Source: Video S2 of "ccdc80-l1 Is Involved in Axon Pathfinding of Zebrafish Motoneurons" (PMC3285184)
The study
The authors ask what the gene ccdc80-l1 does in zebrafish development. They block its translation by injecting 1- to 2-cell embryos with an antisense morpholino against the start site (8 or 12 ng per embryo), and compare these embryos (morphants) with embryos of the same stage injected with the same amount of a control morpholino. They examine muscle, motoneurons and behaviour.

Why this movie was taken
It is the morphant half of a touch test; Video S1 is the control half. A ccdc80-l1 morphant, out of its chorion, is stimulated by touch, at 48 hours post fertilization according to the text. The view is a single panel, apparently plain transmitted light at low magnification, with no fluorescent marker. The dose used for this embryo, the touching tool, the frame interval and the scale are not stated, and no clock or scale bar is printed. The file has 124 frames, of which about 33 are distinct, so many frames are repeats.

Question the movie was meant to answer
How does a morphant embryo move, if at all, when it is touched?

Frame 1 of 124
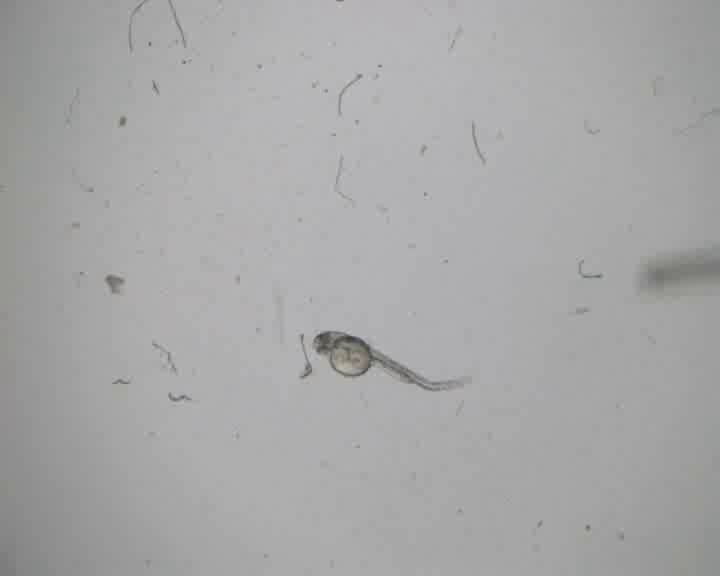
A zebrafish embryo about two days old is lying on its side at rest, and the experiment is about to test its escape circuit. Normally, touch on the trunk or tail excites Rohon-Beard sensory neurons in the spinal cord, while touch on the head excites trigeminal neurons. Hindbrain and spinal interneurons pass the signal to motoneurons, whose axons release acetylcholine onto the myotomes, the segmental muscle blocks flanking the notochord. In other work, wild-type embryos of this age answer with a fast body bend, then alternating left-right contractions that carry them away.

Here ccdc80-l1 translation has been targeted by morpholino, so a weak response could reflect a fault in sensation, central relay, motor axons, synapses or muscle. The touch alone cannot separate these.

The probe, probably the blurred rod beyond the tail, is still well clear of the body, so this is the pre-stimulus state. The embryo has a distinct head, a large round yolk and an extended trunk and tail, so its basic body axis has formed. Its tail angles dorsally instead of lying straight. That may be a fixed curvature of the axis, a developmental defect, or a held contraction; one still frame cannot decide, and it says nothing yet about motility.

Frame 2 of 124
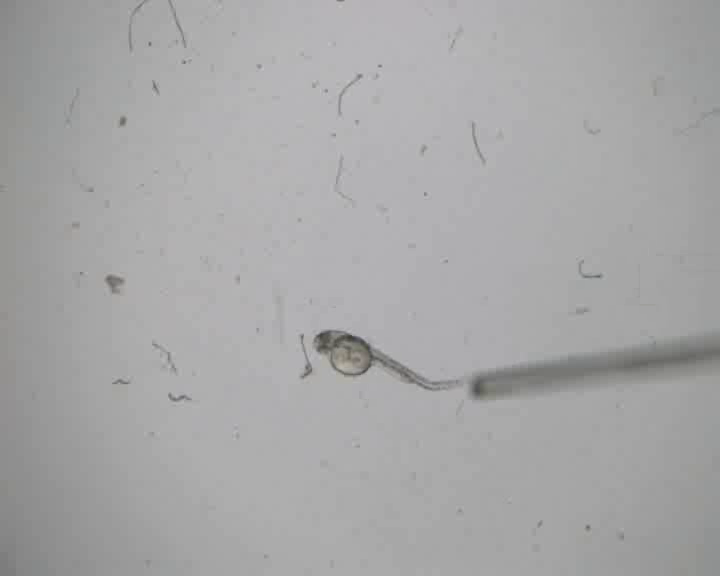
The embryo is still at rest and probably has not been touched yet, although the probe has come right up to its tail. The rod tip stops just short of the visible tail end, while the head, yolk, trunk and tail keep the same position and outline. The rod is blurred along its whole length, so it is probably still above the embryo's level, and this stillness cannot be scored as a failed response.

Once the probe does touch, the first cells to be excited should be the Rohon-Beard neurons whose free endings branch through the tail skin. In wild-type embryos of this age, the motor response follows within tens of milliseconds, but the unknown frame interval means even a normal reaction could fall between frames.

The dorsal angle of the tail is unchanged, which makes a brief twitch less likely and favours a lasting axis curvature, though a sustained contraction is still possible.

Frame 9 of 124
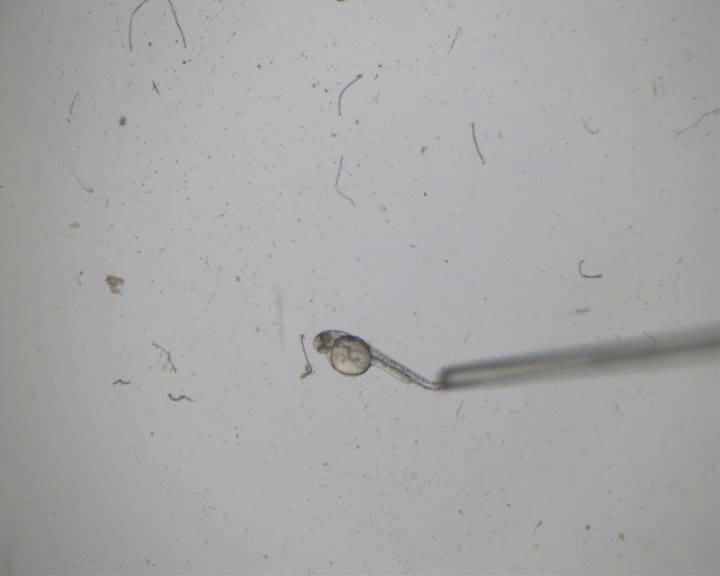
The morphant remains at rest as the probe makes its next approach, and contact is still doubtful. The rod has advanced in one step from beyond the tail to the bend in the tail, where it overlaps the distal tail in our view. Its tip is somewhat sharper, so it is probably lower than before, but no meniscus marks where it enters the water. It may therefore still be above the surface.

Pressure on the tail would deform the skin and open mechanically gated channels in Rohon-Beard endings, but nothing here shows that this has happened. The head, yolk and visible trunk hold their position, with no bend toward either side and no recoil. A twitch confined to the hidden tail tip would be missed.

This stillness therefore says little about the touch circuit. Even if this frame caught the instant of contact, it could precede any motoneuron output to the myotomes, so the next frames are the real test.

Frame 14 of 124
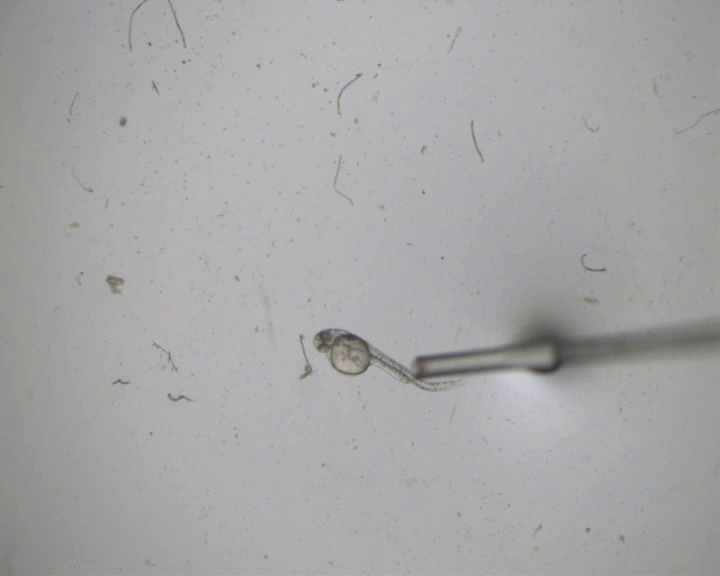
The morphant still shows no escape response, although the probe has now probably entered the water and lies against or just over the dorsal side of its posterior trunk. The head and yolk hold their place, and the tail behind the probe keeps its shallow dorsal curve, with no body bend, recoil or displacement.

The dark bulge and bright patch now along the rod look like a meniscus where it pierces the surface, a sign that was missing while the rod only overlapped the tail. With the sharper tip, this makes contact more plausible, but no dent or shift in the trunk proves it.

If contact is real, Rohon-Beard endings in the trunk skin should be excited, and stillness would begin to suggest a delay or block somewhere from sensation to contraction. The unchanged curve, now in view again, favours a lasting axis defect over a twitch. Faintness at the tail tip could be thin fin fold or refraction.

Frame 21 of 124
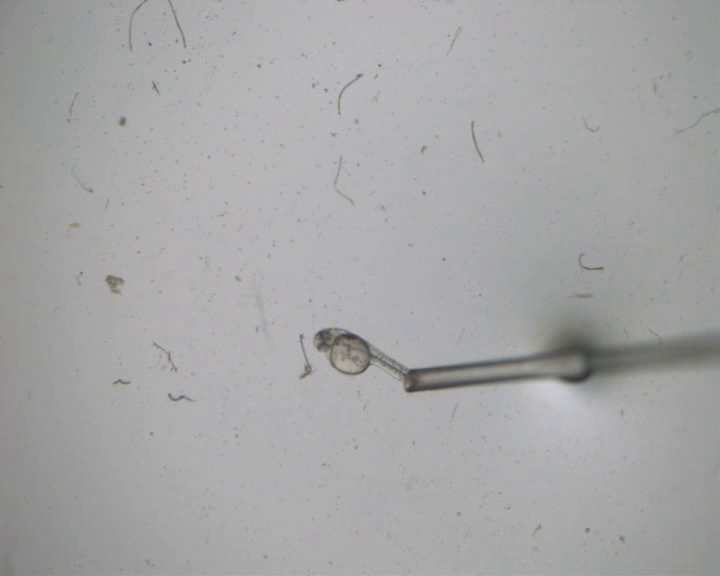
The morphant still shows no escape response, even though the stimulus is now at its most convincing. The probe has gone deeper, with more of its shaft sharp beyond the water entry point, and its tip lies across the posterior trunk. Pressure there should excite Rohon-Beard endings in the trunk and tail skin, though neither a dent in the skin nor neural firing can be resolved.

The head, yolk and visible trunk keep their place and angle. A vigorous, sustained contraction of the anterior myotomes would normally swing or displace them, so none is evident in the sampled frames, although a brief bend and return could fall between them.

The tail has dropped out of view, most likely because the shaft now covers it, so its disappearance is not evidence of a bend. A weak local twitch could be hidden, and a tail pinned under the rod would also move less. Release of the probe should show whether the tail has kept its curve.

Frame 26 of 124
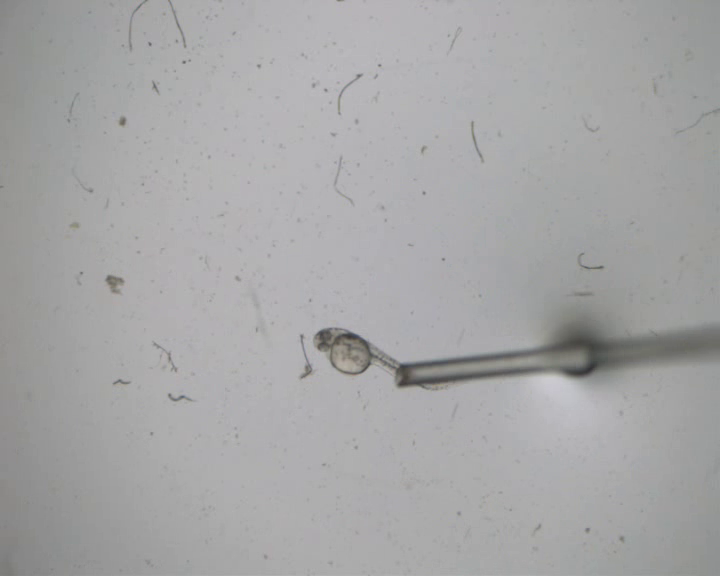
The morphant still shows no escape response as the probe slides a short way headward and dorsally along its posterior trunk. The trunk ahead of the tip keeps its slope, and the head and yolk stay in place, so neither an active body bend nor passive pushing by the rod is evident.

The tail's ventral edge has reappeared along the shaft, still in a shallow curve much like the one seen before the rod covered it. The rod's shift is enough to uncover it, so this need not be a muscle contraction. It supports my reading that the tail was hidden rather than bent away, and again favours a lasting axis curvature.

If the rod is pressing on the skin, its new position should recruit Rohon-Beard endings farther forward. Continued stillness would then point to a failure somewhere between sensation and contraction, but the lack of visible skin deformation still leaves the strength of contact uncertain.

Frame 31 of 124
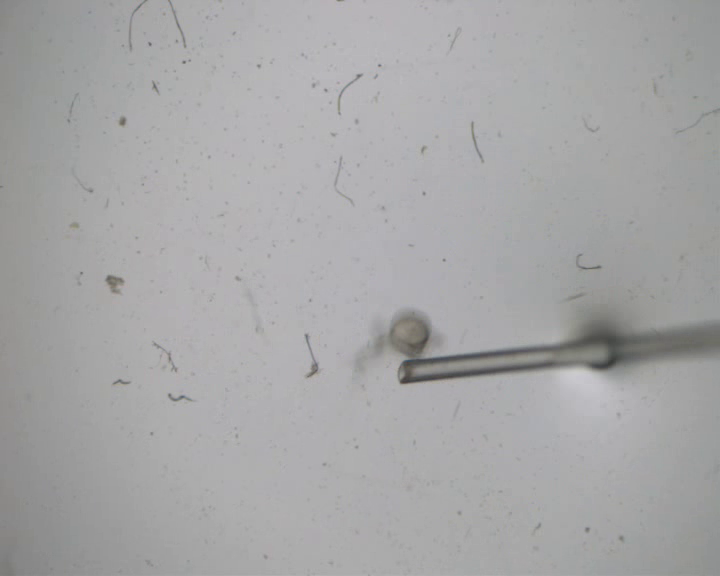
The morphant has now responded: it has swung around almost on the spot, so that its yolk ends beside the probe tip, about one and a half yolk diameters toward the side the probe came from. The embryo is blurred, with a doubled yolk outline, while the rod is sharp and almost where it was. The embryo was therefore probably moving under its own power during the exposure, though a quick flick of the rod between frames cannot be excluded. A faint streak, probably the tail, now trails from the yolk on the side where the head used to point, suggesting near reversal of the body. A nearby fibre shifts slightly, consistent with local water movement, while most debris stays put, which argues against bulk flow.

If active, this means some Rohon-Beard input reaches motoneurons and the myotomes can contract, so the stillness under the probe was not a complete block. In other work, stimulation from behind usually evokes only a small change of direction and forward swimming [PMC4904276]. A near reversal toward the probe is a turn rather than a clean escape, but individual bends, their strength and left-right alternation are unresolved.

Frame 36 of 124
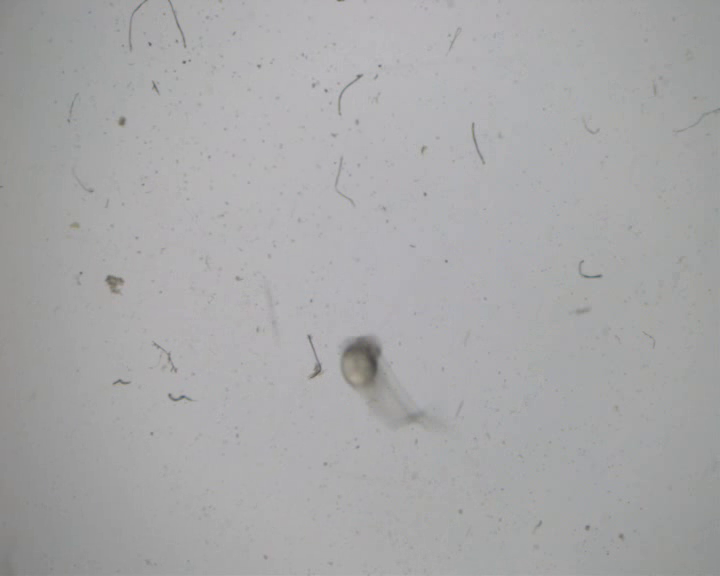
The morphant is still contracting its trunk muscles, now with the probe out of view, so the movement outlasts the touch. The trunk and tail smear into a fan with two faint edges that cross near the tail end, as expected if the tail swept between positions during one exposure. Left and right myotomes probably contracted in turn, although a single sweep or blended frames could look similar. The head and yolk have moved roughly one and a half yolk diameters from their last position, and the tail now trails on the opposite side, so the body has turned again.

The embryo travelled away from the side where the probe was withdrawn, while most debris stayed put, so water drag is an unlikely cause. This makes the rod flick I allowed for at frame 31 much less likely. At least some motoneurons therefore drive working muscle, and the axis is not rigidly fixed. So far the path combines turning with modest displacement; speed and strength remain unknown without timing and the control.

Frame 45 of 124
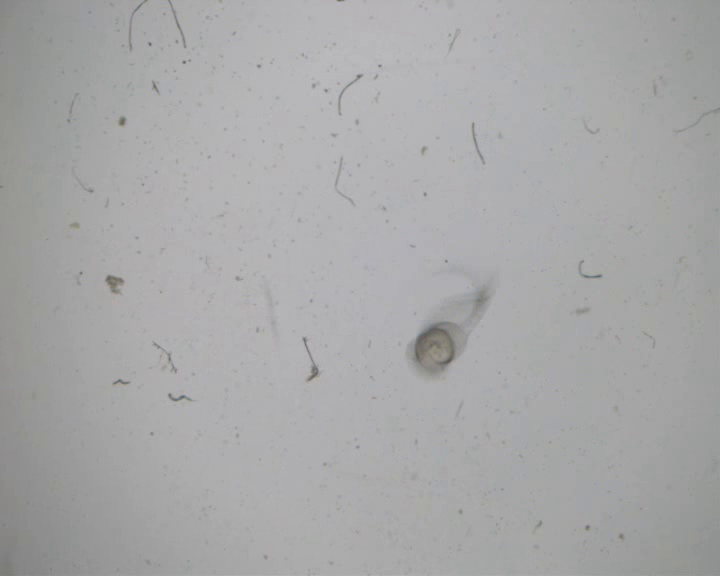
The morphant keeps contracting its trunk muscles with no probe in view, so spinal circuits are probably sustaining a bout of movement rather than a single twitch. The yolk is fairly sharp, while the head region smears around it and the trunk and tail leave at least two tracks, one nearly straight and one hooked at the end. The body was therefore swinging about the yolk during this exposure, with little forward travel at that instant. The hooked track adds to the evidence that the tail can flex. Alternating left and right myotome contractions would explain this, but one large sweep or blended frames could too.

The embryo has shifted about two yolk diameters, but this took it back past the place where it was touched, onto the side the probe had come from. Its tail has turned roughly a quarter circle and its head now points back toward where it came from. Motor output thus produces displacement, but not steady flight from the stimulus, so directional control looks poor so far. Uneven drive, weak muscle, the bent tail or drag from the yolk could each contribute. The route between these positions was not captured, so neither speed nor circling can be established.

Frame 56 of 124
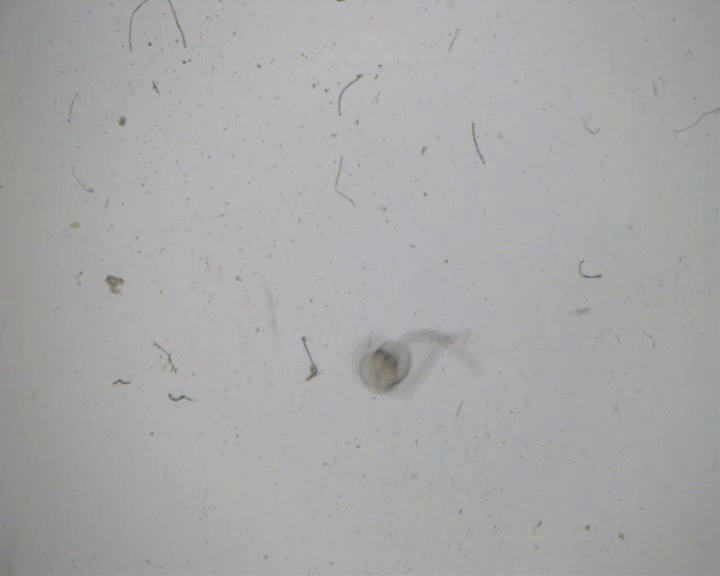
The morphant's swimming bout continues, now with net travel: its yolk has shifted about one and a half yolk diameters, roughly the way the head seemed to face at frame 45. This makes my "poor directional control" too strong for this stretch, although the path leads back toward earlier positions and the body axis has turned again, by perhaps 30 degrees.

The trunk leaves two tracks from opposite sides of the yolk, one arched and one nearly straight, crossing near the distal tail. That is the best evidence yet for opposing bends, as if left and right myotomes contracted in turn, probably under the spinal circuits' reciprocal inhibition across the midline. For such bends to show in this plane, the embryo has probably rolled off its side. The overlapping yolk outlines show the whole body shifting too, but one sweep or blended frames could still mimic alternation.

Motor axons, synapses and muscle therefore work well enough for repeated propulsion; whether they are weaker than normal remains open.

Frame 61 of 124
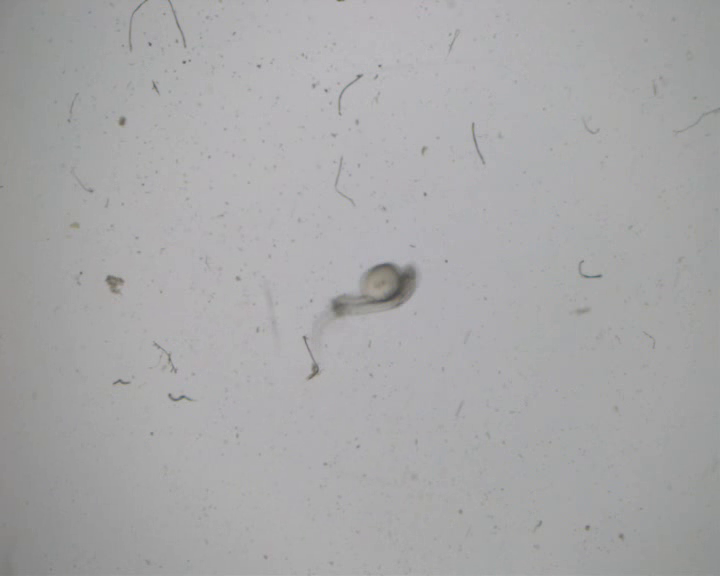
The morphant's bout continues with a large turn: it moved about two yolk diameters and turned by roughly half a circle, so the head now points nearly opposite to its direction at frame 56. Muscle output is reorienting the body more than driving it along one sustained heading. The trunk is sharp for the first time since the touch response began, but the tail is still smeared, so this is probably a momentary slow phase between strokes.

The embryo is back in side view, with the yolk on one edge of the trunk, which supports my inference that it had rolled during the bending. The heavy yolk could contribute to rolling.

The tail fades beyond a dark patch at the end of the visible trunk and curves away from the yolk side, as the dorsal curve did at rest. That may be a lasting axis defect. However, left-right bends now point toward or away from the viewer, so the dark patch is probably a foreshortened, actively bent tail base, and the myotomes need not be relaxed.

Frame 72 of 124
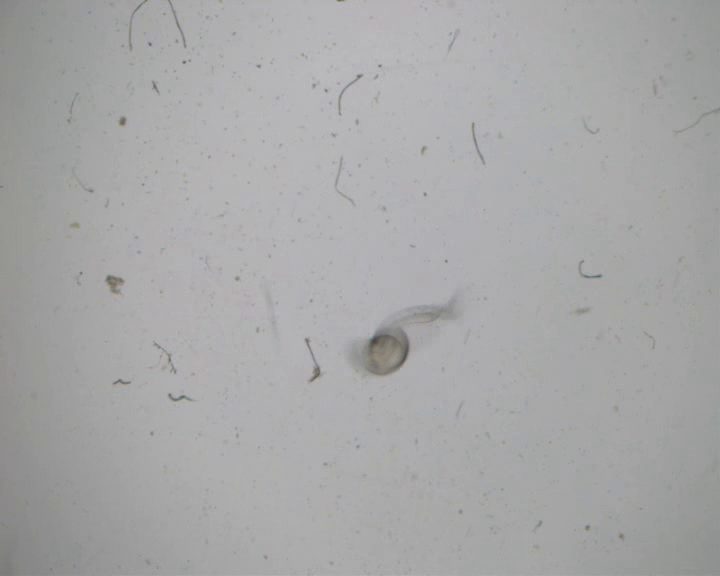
The morphant's swimming bout continues with two more steps of combined travel and turning. The embryo moved about one yolk diameter, then about one and a half more, each time roughly head first. Its trunk axis also turned by about a quarter circle in each step, apparently in the same sense, leaving it nearly reversed. This is the first good hint of circling, although large turns could be missed between frames.

The embryo has rolled again, with head and anterior trunk now largely overlapping the yolk. In the first step a fairly sharp trunk ends in a blurred dark knob, probably the tail bent out of the plane of view. In the second, the head and the end of the tail blur. The myotomes are therefore still bending the body. The nearest fibre shifts slightly, probably stirred by these strokes.

Motoneurons and muscle thus sustain thrust, but it turns into curved travel. The bent tail, rolling with the heavy yolk or uneven left-right drive could each explain this; the movie cannot separate them.

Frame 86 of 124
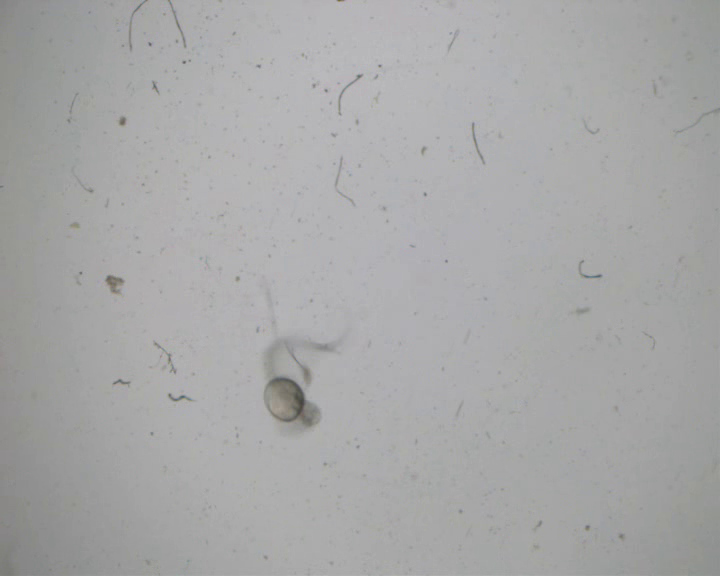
The morphant is still swimming, alternating between thrust and sharp turning. It first travels about one yolk diameter head first on nearly the same heading, while its tail smears into a fan. It then shifts about one and a half more and swings its head round by well over a right angle. That straighter stretch weakens the steady circling I suggested at frame 72; bouts of forward travel broken by turns fit better.

The body now forms a deep hook: the blurred trunk leaves the yolk opposite the head, then bends toward the side the head faces. This exceeds the resting tail curve, so active contraction is probably adding to any fixed defect. If the bend is lateral, myotomes on one side are probably shortening while the other side is inhibited, but rolling leaves its plane uncertain. The thin line inside the hook is probably the nearby fibre, tilted by contact or wake, not a second tail position.

Motoneurons therefore still recruit forceful bends well after touch, although whether they tire sooner than controls is unknown.

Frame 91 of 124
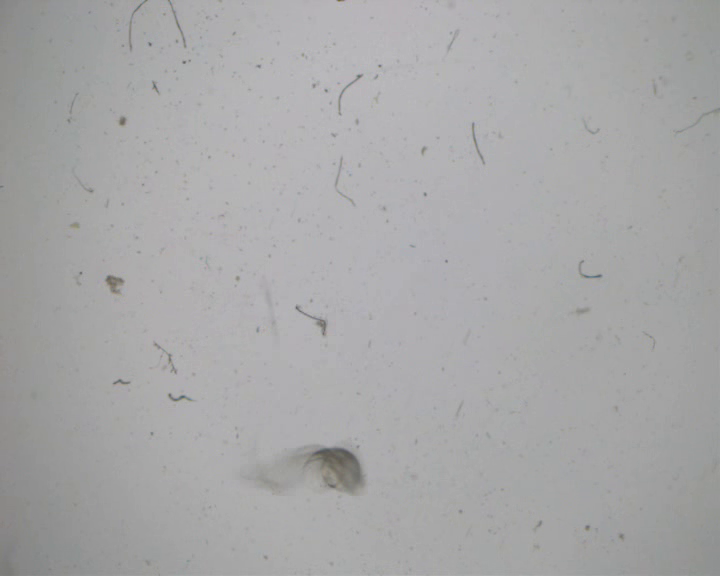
The morphant has turned its deep hook into thrust: the trunk has unfolded, and the embryo has moved about two yolk diameters, within perhaps 30 degrees of the way its head was facing. The tail now trails behind the yolk in a faint fan. The myotomes on the inside of the hook probably relaxed while those opposite shortened, driving the tail back against the water, although the intermediate bends were not captured.

The loose fibre, now standing alone, confirms that it was not a second tail position. It has been tilted and carried about one yolk diameter backward, against the embryo's travel, while more distant debris stayed put. That fits local water or contact pushed rearward by the stroke.

The yolk and head smear far more than before, so the whole body is moving fast relative to the exposure. The apparent stillness before this step probably reflects repeated frames, not a motor pause. Motor output late in the bout can therefore still propel the embryo, with no clear sign of fatigue.

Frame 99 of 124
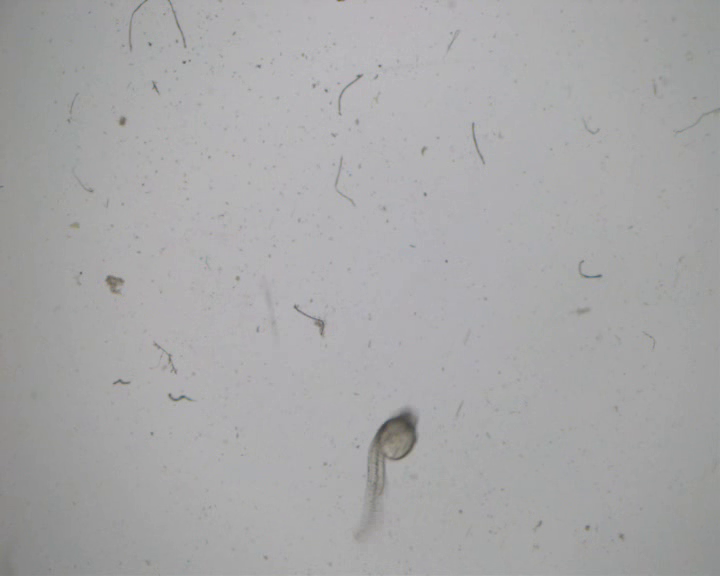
The morphant is still swimming, and this step again combines travel with turning: it moved about one and a half yolk diameters while its body axis swung round by roughly a quarter circle. The path runs between the old and new headings, as expected if one side's myotomes bent the body while it still carried forward speed. The turning stroke itself was not captured.

The yolk and anterior trunk are now fairly sharp, but the head and distal tail still smear, so the body is probably between strokes or moving more slowly, with bending concentrated at its ends. Frame 61 showed that such a moment need not mean a pause.

The embryo is back nearer side view. The narrow band beside the trunk is probably the yolk extension, though a second trunk position could look similar. The tail again veers away from the yolk side, as it did at rest, but its blur leaves active bending possible, so this is weak evidence for a lasting dorsal curvature.

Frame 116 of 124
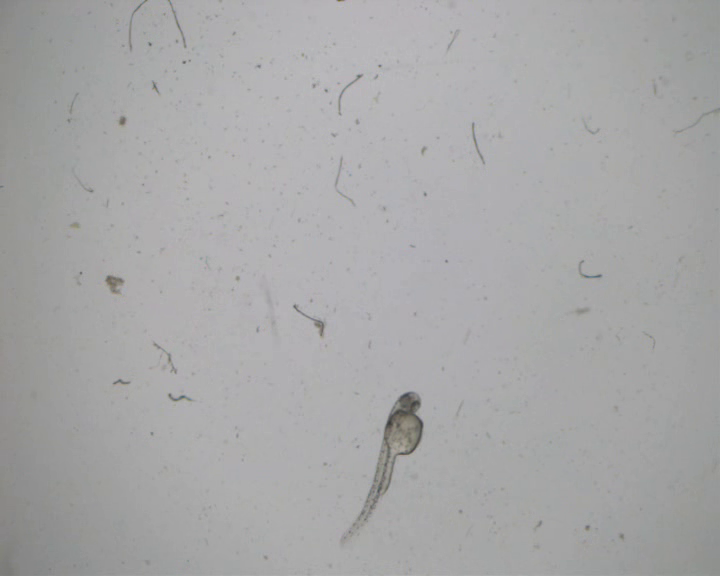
The morphant's swimming bout has ended, and the embryo is resting on its side without the probe having returned. After frame 99 it slid only about a quarter of a yolk diameter headward while its trunk straightened slightly and its tail shifted. It had settled by frame 104 and has since held one position, with head, eye, yolk and trunk all sharp. Unlike at frame 61 the stillness lasts. Excitatory drive to the spinal swimming circuit has probably decayed, leaving the motoneurons quiet and the myotomes relaxed.

The band beside the trunk is now clearly the yolk extension. With no movement to explain it, the tail still veers dorsally, but by only about 20 degrees, roughly half the 40 degrees or so before touch. A mild lasting axis curvature is therefore likely, while the rest of the earlier bend was probably a held posture or a different viewing angle. Lying on the side is normal at this age, before the swim bladder inflates. Whether the bout was shorter or weaker than normal requires the control and timing.

